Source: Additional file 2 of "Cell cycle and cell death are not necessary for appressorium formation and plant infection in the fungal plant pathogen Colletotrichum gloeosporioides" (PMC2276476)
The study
The authors follow nuclei in spores (conidia) of C. gloeosporioides f. sp. aeschynomene as they germinate and form infection structures, and use cell cycle and cytoskeleton inhibitors to test how nuclear division and changes in cell shape are related.

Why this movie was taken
It belongs to the basic description of germination and is the companion to a movie of the first nuclear division; this one is meant to cover the period of the second. The caption mentions no inhibitor, so the spores are presumably untreated. Green is presumably histone H1 fused to eGFP (strain H1-13), which labels nuclei; the grey image appears to be transmitted light showing cell outlines. Single panel. Pictures were taken every 3 min at 25× magnification. No clock or scale bar is visible in the frames supplied, and the start time after induction of germination is not given. The surface and medium are not stated for this movie.

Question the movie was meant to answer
When and where do nuclei divide, relative to any visible change in the shape of the spore?

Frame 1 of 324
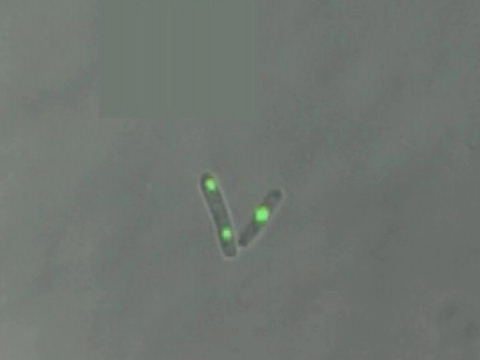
Two conidia of this plant pathogen lie on the substrate, each a walled rod that normally leaves dispersal as a single cell with one nucleus. Germination restarts metabolism, the cell cycle and polarised growth. In related *Colletotrichum* species, a mitosis and a septum typically turn the spore into two cells, after which a germ tube emerges and can end in an appressorium, the swelling used to enter the host. Histone H1-eGFP presumably marks chromatin here, so each compact spot reads as a nucleus, and transmitted light shows the wall outline. The film asks whether nuclear division comes before, accompanies or follows outgrowth.

The two spores are at different stages. The longer one already holds two well-separated nuclei, one close to a tip and the other set back from the opposite end, so it has probably completed its first mitosis before filming began. Its neighbour has one nucleus near mid-length, larger and brighter than either of the pair. That fits an undivided nucleus, perhaps with replicated DNA, though focus or saturation could exaggerate the difference. Both outlines are smooth rods without a germ tube, so the first division apparently needs no visible outgrowth. I cannot resolve a septum between the paired nuclei.

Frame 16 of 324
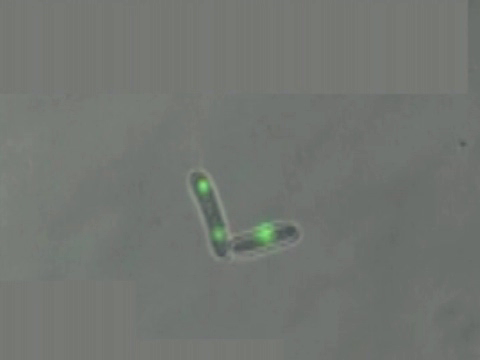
Neither spore has divided a nucleus or begun to grow out. In the longer spore the two nuclei keep their positions and spacing, as expected of daughters in interphase after a completed first mitosis. The neighbour still has one nucleus near mid-length, so it has not followed. Its histone signal looks broader and patchier by the end, but that coincides with the spore moving and a doubled outline, so I would not read it as chromatin condensing or separating.

The abrupt change is that the uninucleate spore swings round late in the interval, its near end staying beside its neighbour while the far end sweeps through a wide angle. Its length hardly changes and no germ tube appears, so this is probably passive pivoting by fluid or stage movement. It suggests weak attachment along most of the wall, perhaps with adhesion at the near end. In other *Colletotrichum* spores, secreted glycoproteins strengthen adhesion before germ tubes form.

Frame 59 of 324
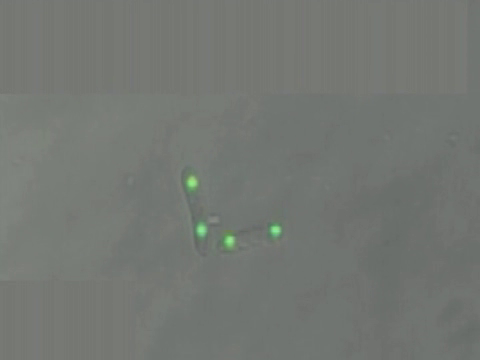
The lagging spore now completes its first mitosis without any visible outgrowth. Its single nucleus is still compact and undivided in the picture at frame 30, which supports reading its earlier patchiness as motion. In the next picture, at frame 37, two smaller histone-labelled masses lie along the spore's long axis, about a third of its length apart. Each picture is held for about seven frames, so at one picture per 3 min the chromatin separated within about 3 min, between 12 and 15 min after the start. One picture later, at frame 45, the daughters are about 60% of the spore's length apart, and they then separate only slightly more. The spindle probably elongates along the rod, and microtubules and motors then carry the daughters toward opposite ends. That would place one nucleus in each future cell, but the faded outline hides any septum.

The daughters end up roughly as in the longer spore, one near a tip and one set back, supporting the idea that it divided earlier. Its own two nuclei stay undivided. A small projection appears on its flank near the set-back nucleus from frame 45, about 18 min after the start, and enlarges: perhaps an emerging germ tube, though adhering material is possible.

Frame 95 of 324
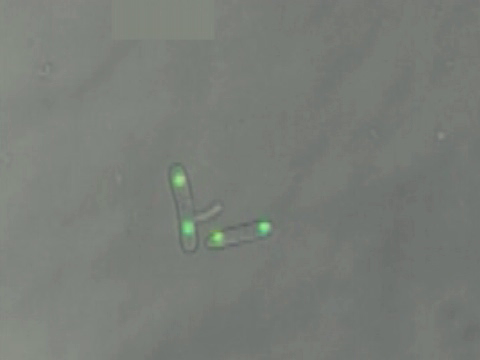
The longer spore has germinated, extending a germ tube from the flank beside its set-back nucleus. The projection that was ambiguous earlier joins the spore wall by frame 77, then lengthens steadily and curves while staying narrow, reaching about a third of the spore's length. That persistent directional elongation argues against adhering debris. Growth is probably confined to the tip, where actin-guided secretory vesicles deliver membrane and wall-building enzymes while turgor pushes the softened wall outward.

Outgrowth therefore precedes any second mitosis: both nuclei stay compact, undivided and at the same spacing in the spore body, with no histone signal in the tube. Early extension evidently needs neither a nucleus inside it nor another division. The nearer nucleus could still be preparing to divide, since H1 does not report DNA replication.

The neighbour keeps two nuclei but has no tube, so completing the first mitosis does not immediately trigger outgrowth. Its later division makes delay the simplest explanation.

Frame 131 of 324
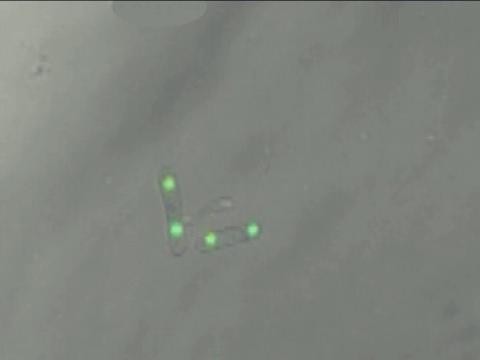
The germ tube keeps elongating while all four nuclei remain undivided. It lengthens from about a third to somewhat over half the spore's length, in the same general direction, so the tip has probably kept a stable site of vesicle delivery and wall synthesis. Only five new pictures fall in this interval, about 15 min, so the tube is adding roughly 0.8 spore length per hour. That sustained pace is probably fed by conidial reserves.

The far end of the tube now looks broader, with a bright spot. This could be the start of appressorial swelling, but the spore outlines lose focus over the same period, so I would not yet call it differentiation.

Histone signal stays in the spore body, with the set-back nucleus beside the tube's base but not entering it. Outgrowth thus continues ahead of any second mitosis here. The spots look tighter in both spores, which fits the focus shift better than simultaneous chromatin condensation. The neighbour still has no visible tube.

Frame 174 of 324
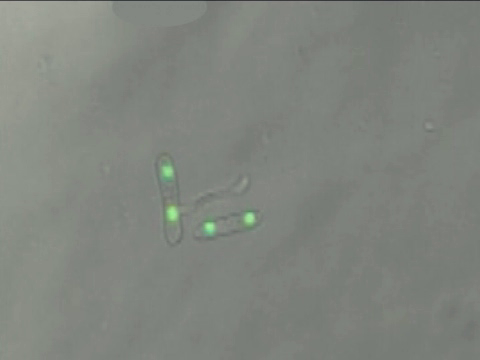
The germ tube continues to grow from its tip, lengthening from somewhat over half to about four-fifths of the spore's length in about 18 min. Its end now bends away from the neighbouring spore, so the site of vesicle delivery at the apex has probably shifted slightly. A response to contact or to the other spore is possible, but one bend cannot show that.

Near frame 153 the tube comes into clearer view as a continuous, nearly parallel-sided filament, so the broad bright end noted earlier was probably a focus effect. The tip still looks slightly wide, but no rounded, septum-bounded appressorium is visible.

All four nuclei stay undivided, and none enters the tube. Late in the interval the set-back nucleus begins to shift from the spore-end side of the tube base toward the base itself, perhaps drawn by microtubules. The spots broaden when the spore walls sharpen and tighten again afterwards, confirming that apparent compaction followed focus. The second mitosis still lags behind outgrowth, now by nearly an hour since the projection appeared. The neighbour remains binucleate without a tube about an hour after its own mitosis; in this study's companion movie a tube appears roughly 48 min after the first mitosis, so this is a modest delay rather than evidence of arrest.

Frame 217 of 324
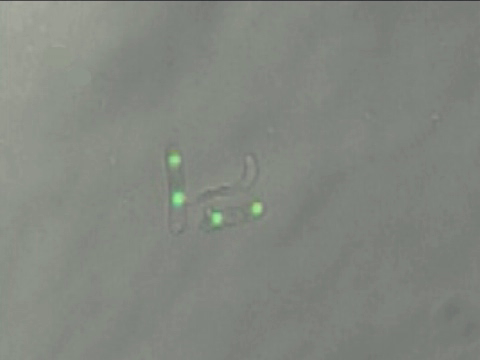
The set-back nucleus has moved along the spore to lie level with the mouth of the germ tube, as though being positioned for division there. Earlier it sat on the spore-end side of the tube base; it has now shifted by about a tenth of the spore's length toward its undivided partner, while that partner keeps its distance from the spore's ends. Microtubules and motors probably pull it, though cytoplasm flowing toward the tube could also carry it. It has not entered the tube, which still holds no histone signal, and all four nuclei remain single.

The germ tube keeps growing at its tip and is now about as long as the spore that made it, up from about four-fifths in about 18 min. The new growth has continued the bend, so the end runs roughly parallel to the parent spore and away from the neighbour. A gradual curve laid down as the tube lengthens suggests the apical site of vesicle delivery has been turning steadily. The tip stays rounded, with no appressorial swelling.

From frame 203 the neighbour shows a tiny speck at its flank beside the set-back nucleus. The position resembles the first spore's outgrowth site, so it may be germinating late, but adhering material is still possible.

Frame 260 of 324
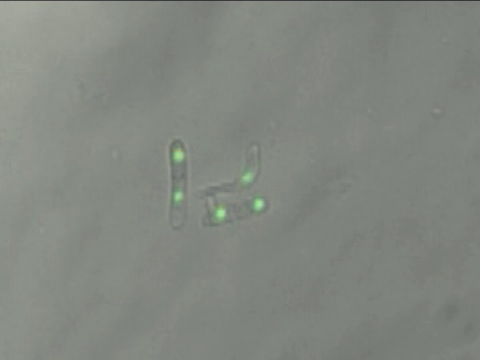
The germinated spore now completes its second mitosis, more than 80 min after its germ tube appeared. The set-back nucleus, which had moved level with the tube mouth, is still single in the picture at frame 239. In the next, at frame 246, two smaller, dimmer histone masses replace it, as expected when chromatin is shared: one just inside the tube, the other nearer the spore's end. Separation thus takes no more than about 3 min, and the spindle probably drives the daughters apart across the tube mouth. One picture later, at frame 253, the tube daughter has reached the bend, a move of about 0.6 spore length in 3 min, while its sister has returned to the parent nucleus's former position. Both then stay put. Such fast, directed movements suggest microtubules and motors.

Tip growth does not push the nucleus along. The tube lengthens until about frame 239 and then adds nothing measurable through and after the division, so extension pauses or ends at about the time of mitosis.

The nucleus near the opposite tip does not divide, so the two cycles are out of step, perhaps because an unresolved septum separates them.

The neighbour's speck has lengthened into a short projection joined to its flank, so it is probably germinating late, again before its second mitosis.

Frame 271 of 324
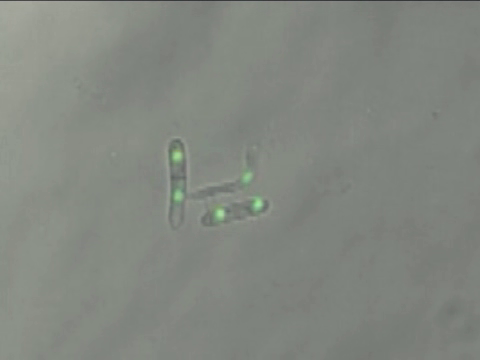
A septum divides the germinated spore into two cells: in the picture at frame 268 a thin dark line crosses the rod about midway between its two nuclei. The outlines sharpen at the same moment, so refocusing probably revealed a wall already there, most likely built by an actomyosin ring after the first mitosis. This strengthens the explanation for the unequal second division: the nucleus that divided shares a cell with the germ tube, while the undivided one sits behind the septum. Septal pores may still connect them.

The nuclei hold their places over this one new picture, about 3 min, with one second-mitosis daughter at the tube's bend and its sister at the base, so sorting is finished for now. The tube shows no clear lengthening and no septum.

The pale spore end beyond the sister nucleus may be vacuolated, perhaps as cytoplasm moves into the tube. The neighbour's projection nearly meets this tube, then fades with the focus change, so neither retraction nor fusion can be inferred.

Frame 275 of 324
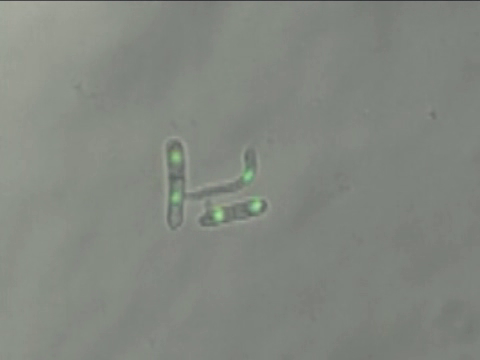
Nothing in either spore visibly divides or moves over the one new picture here, about 3 min. The second-mitosis daughters stay at the tube's bend and beside its base, and the nucleus behind the septum is still single. All three histone spots in this germling are therefore probably in interphase. The spore nuclei look dimmer only as the focal plane jumps.

That refocusing settles two points about form. The neighbour's short projection is faintly visible again on its flank, so its earlier fading was not retraction. It appears to stop just short of the other spore's tube, giving no evidence of fusion. The first germ tube is seen as continuous from the spore to a rounded, barely widened tip, with no resolvable septum or appressorium. The line across the first spore is still there in this second, independent picture, which supports a septum.

The neighbour now shows faint transverse lines between its nuclei, possibly a septum from its first division. The germinated spore's pale end looks less empty, weakening my suggestion of vacuolation.

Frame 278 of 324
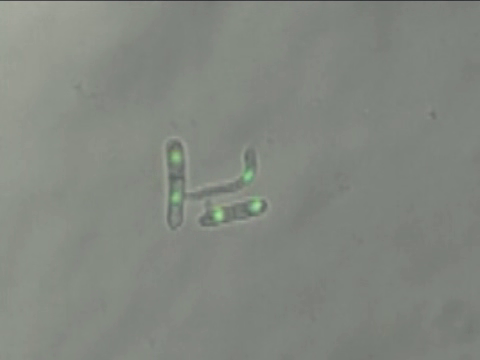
Nothing new can be said about pace here, because these frames hold the same picture as frame 275 and no further time in the germlings is sampled. That picture, about 12 min after the daughters first appeared apart, shows how the nuclei have been allotted: one second-mitosis daughter at the tube's bend, its sister beside the base, one undivided nucleus behind the septum and two in the neighbour.

The compact, single spots fit daughters that have settled into interphase, probably held in place by microtubules and motors. The tube nucleus looks slightly drawn out along the tube, most simply because the narrow filament confines it. The faint transverse lines between the neighbour's nuclei are compatible with a septum but get no independent test.

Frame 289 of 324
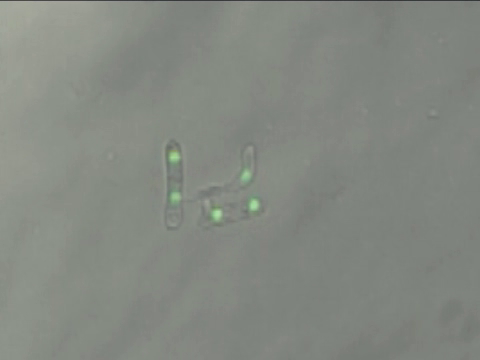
All five nuclei stay single and in place over two new pictures, about 6 min, so this is probably still interphase in both spores. The germinated spore's second-mitosis daughters remain at the tube's bend and beside its base, and the nucleus behind the septum has not followed, about 18 min after its counterpart's chromatin separated. The mitotic asymmetry is therefore more than a brief offset, as expected if the two cells run separate cycles. The tube tip is no farther out than it was just before the division, so extension has been at a standstill for about 20 min. The nuclei and the septum change appearance with a refocus near frame 282, so neither reports chromatin change or wall loss.

The tube's base, middle and tip go out of focus differently, which suggests that it does not lie flat. The neighbour's projection now appears as a pale finger reaching toward the tube. Conidia of C. gloeosporioides can fuse through anastomosis tubes (PMC8306183), but overlap at different heights would look the same. A rounded pale outline in the spore end beyond the sister nucleus makes a vacuole plausible again, though still focus-dependent.

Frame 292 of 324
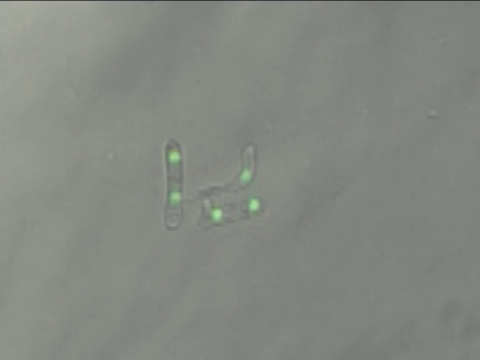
These frames hold the same picture as frame 289, so they sample no further time and cannot show whether a division is beginning. In that picture all five nuclei are single and in place, with no separated chromatin in the nucleus behind the septum or in the neighbour's pair. Since both earlier separations occurred within one 3 min step, a new one could arise between two successive pictures without warning, and a nucleus preparing to divide would look the same with histone H1.

The tube nucleus lies at the bend, well behind an unswollen apex, so there is no sign of commitment to an appressorium. Fusion between the two tubes and a vacuole in the germinated spore's end remain untested.

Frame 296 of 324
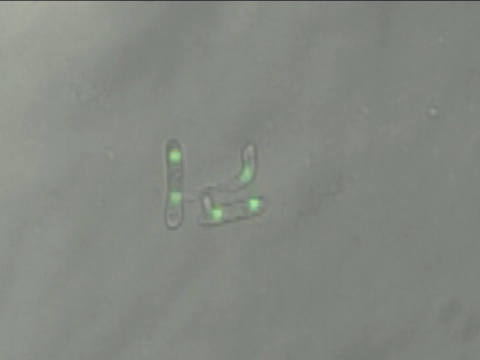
Both spores most simply remain in interphase: in the one new picture here, about 3 min on, all five nuclei stay single and in place. The tube nucleus looks somewhat longer and dimmer as the focal plane shifts, but it still forms one mass at the bend, so this shows neither chromatin condensation nor separation. The tip shows no growth or swelling.

The shift sharpens the neighbour's wall, and its short projection now reads clearly as an outgrowth with two walls and a closed, rounded end, which meets the dark edge of the germinated spore's tube in projection. That weakens the earlier view that it stops short, and contact is plausible. Fusion would need the two walls to open between them, which cannot be resolved here, and no nucleus crosses. The germinated spore's end beyond the sister nucleus still looks pale, with an altered internal outline, so a vacuole remains possible.

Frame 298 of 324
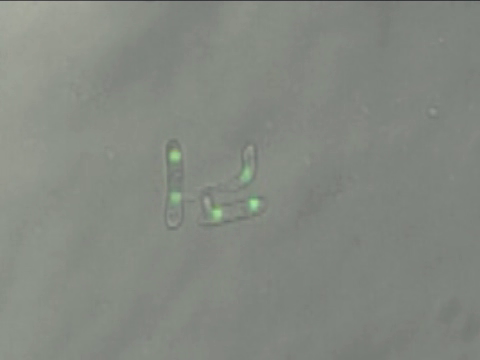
These frames hold the same picture as frame 296, so the germlings have had no further time in which to change. All five nuclei are single, including the second-mitosis daughters at the tube's bend and base, so interphase remains the simplest reading.

The neighbour's projection keeps the form of a late germ tube: two walls of roughly the first tube's width, closed at the end, rising from the flank beside the set-back nucleus. In C. gloeosporioides, conidial anastomosis tubes are generally shorter and thinner than germ tubes (PMC8306183), so this width favours a germ tube, although its shortness and approach to the other tube keep fusion worth considering. No nucleus has entered it, and the neighbour still shows no second mitosis.

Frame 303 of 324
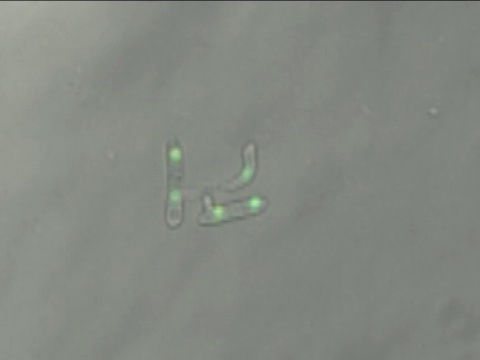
All five nuclei stay single and in place in the one new picture here, about 3 min on, so interphase remains the simplest state in both spores. The nucleus behind the germinated spore's septum and both of the neighbour's still show no second mitosis, and the first tube's tip shows no measurable growth or swelling.

The neighbour's projection again shows two roughly parallel walls and a rounded end, now at a slightly different focus, which supports a late germ tube. It is no longer than it was around the time of the second mitosis, so this tube too has stopped lengthening. Its end runs almost into the outline of the first spore's tube, so obstruction by contact is possible, but crossing at different heights would look the same. Both tips standing still could also mean shared conditions, such as spent reserves or light exposure. No nucleus has entered the projection.

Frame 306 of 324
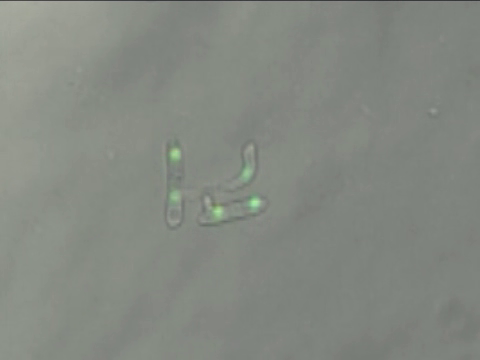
These frames hold the same picture as frame 303, so neither growth nor division can be judged across them. All five nuclei are single, with no separated chromatin, and interphase remains the simplest reading; a nucleus replicating its DNA or preparing for mitosis would look the same with histone H1.

The first germ tube's nucleus sits at the bend, well behind an unswollen tip, which fits a nucleus held in position by the cytoskeleton but does not demonstrate it. The neighbour's projection is still without a nucleus, and its end lies against the other spore's tube in projection, so contact and crossing at different heights cannot be separated.

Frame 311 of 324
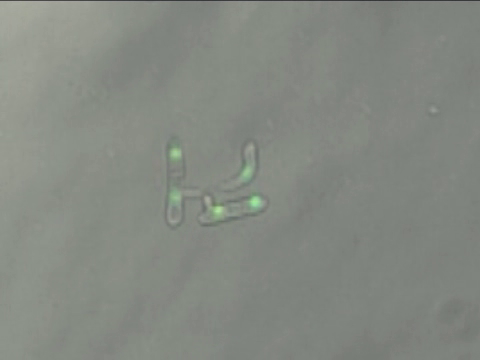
The neighbouring spore is now best read as a two-celled conidium germinating from one cell, again before any second mitosis. In the one new picture, at frame 311, its projection appears as a short tube with two nearly parallel walls, continuous with the flank beside the set-back nucleus. Its walls sharpen as focus shifts, so this is not a burst of growth, but it supports a late germ tube of ordinary width.

A transverse line is also clearer between this spore's two nuclei. Seeing it at a different focus strengthens the case for a septum laid down after the first mitosis, placing the tube and the set-back nucleus in the same cell, as in the first germling.

The new tube ends at the path of the first one, a short way out from that tube's base; contact is possible, but no opening between walls is resolved. The first tube's base is sharp while its middle is blurred, so it changes height there. All five nuclei stay single and in place, and none enters the new tube, so interphase remains the simplest reading.

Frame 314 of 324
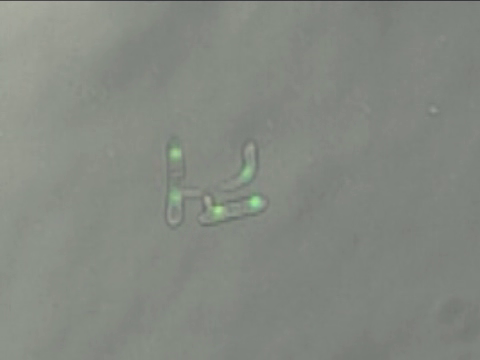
These frames hold the same picture as frame 311, so no change could appear. All five nuclei are single, and interphase remains the simplest reading. The nucleus at the first germ tube's bend is drawn out along the filament as one mass, while those in the wider spore bodies are rounder, which fits confinement by the tube rather than a new division.

The neighbour's short tube holds no nucleus, so this germling still shows outgrowth without a second mitosis. Its tube first showed less than 50 min ago, and the first germling waited more than 80 min between outgrowth and second mitosis, so the absence of a division here is not yet a difference between them. The end of its tube meets the first tube's path just where that tube's walls are hardest to see, so contact and crossing at different heights remain unresolved.

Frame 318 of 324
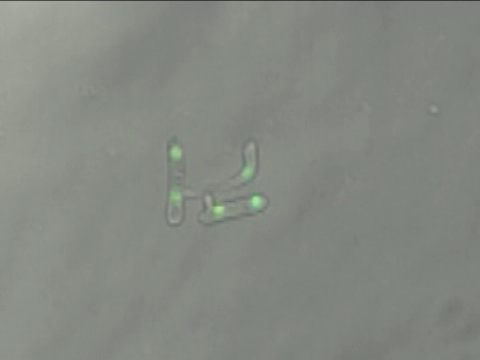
Both spores most simply remain in interphase: in the one new picture here, about 3 min on, all five nuclei stay single and in place. The second-mitosis daughters still sit at the first tube's bend and beside its base. No nucleus has entered the neighbour's short tube, which has not measurably lengthened, and the first tube's tip is also where it was just before the second mitosis, about half an hour ago.

A small focus shift adds one point about the possible contact. The neighbour's tube keeps a dark, rounded outline around its end, as expected of a closed, walled tip, while the nearby stretch of the first tube blurs almost completely. The two probably lie at different heights there, which favours crossing or close approach over fusion, though touching walls cannot be excluded. The transverse structure between the neighbour's nuclei fades with the same shift, so that is not evidence of septum loss.

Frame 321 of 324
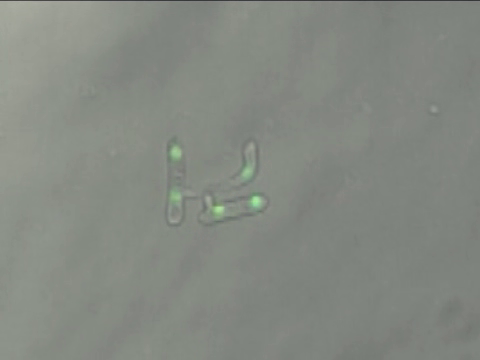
These last frames hold the same picture as frame 318, about 132 min after the first, so the germlings end the record as they were: five single nuclei, no separating chromatin, no nucleus in the neighbour's short tube and an unswollen tip on the first.

The two second-mitosis daughters, at the first tube's base and bend, look dimmer than the neighbour's two nuclei but hardly dimmer than the undivided nucleus behind the septum. Less chromatin per nucleus after a recent division would explain the first contrast, since each daughter carries clearly less signal than their parent did. It would not explain the faintness of the undivided nucleus, which has dimmed by about a third since the division of its counterpart without dividing itself. Focus, bleaching and differences in height probably contribute, so histone H1 brightness cannot settle their cell cycle stage. Contact between the tubes and a vacuole in the pale spore end remain untested.

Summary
Germinating conidia combine mitosis, septation and tip growth so that new cells and their extensions receive nuclei. The film contains 45 distinct pictures, each held for about seven frames, so at one picture per 3 min it covers about 132 min. Times count from the first frame. One spore began with two nuclei. The other divided its single nucleus along the rod between 12 and 15 min (frames 30 and 37), with no outgrowth.

The first spore formed a projection beside its set-back nucleus at about 18 min (frame 45), clearly a germ tube by 30 min. It grew at roughly 0.8 spore length per hour, probably through vesicle delivery to the tip, and reached spore length near 90 min (frame 217). Between about 65 and 90 min the set-back nucleus moved level with the tube mouth. It divided between 99 and 102 min (frames 239 and 246). By 105 min (frame 253) one daughter had reached the tube's bend and the other had returned to the base. The nucleus across the septum stayed single. The tube stopped lengthening at about the time of this division. The neighbour grew a short lateral tube, first seen at about 84 min (frame 203), which stopped near 105 min; it remained binucleate. No appressorium was seen.

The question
The movie answers this partly. In the germling with a second mitosis, that division followed germ tube emergence by about 81–84 min. The dividing nucleus lay in the spore body, level with the tube base. At the first picture after division one daughter was just inside the tube, so the division probably spanned its mouth, but no spindle was seen. The first mitosis, in the neighbour, occurred inside the spore 69–72 min before outgrowth; in the companion movie it preceded outgrowth by about 48 min. The neighbour's tube was only about 48 min old at the end, too young for its lack of a second mitosis to mean much. Only one example of each division was filmed here, and order does not prove dependence.

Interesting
1. Only the nucleus in the tube-bearing cell entered the second mitosis; its counterpart across the septum stayed single for the remaining 30 min. The septum may isolate cell cycle control, or the other nucleus may be delayed. I am confident of the asymmetry in this germling, not its cause. Septation mutants and DNA-replication reporters in many spores would test it.

2. The nucleus moved to the tube mouth before dividing, and one daughter then travelled about 0.6 spore length within 3 min while its sister returned to the parent's position. This suggests active positioning and transport. I am confident of the movements but unsure of the mechanism. Labelled microtubules, with depolymerisation or dynein loss before or just after mitosis, would test it.

3. The first tube stopped extending at about the second mitosis and did not resume in half an hour, and the neighbour's stopped soon after, at the first tube's path. Mitosis or contact could halt growth, but the companion movie's tube also slowed without a second mitosis, so spent reserves or light exposure are as likely. Confidence in the stop is good, in any cause low. Less illumination, added nutrients and isolated spores would separate these.

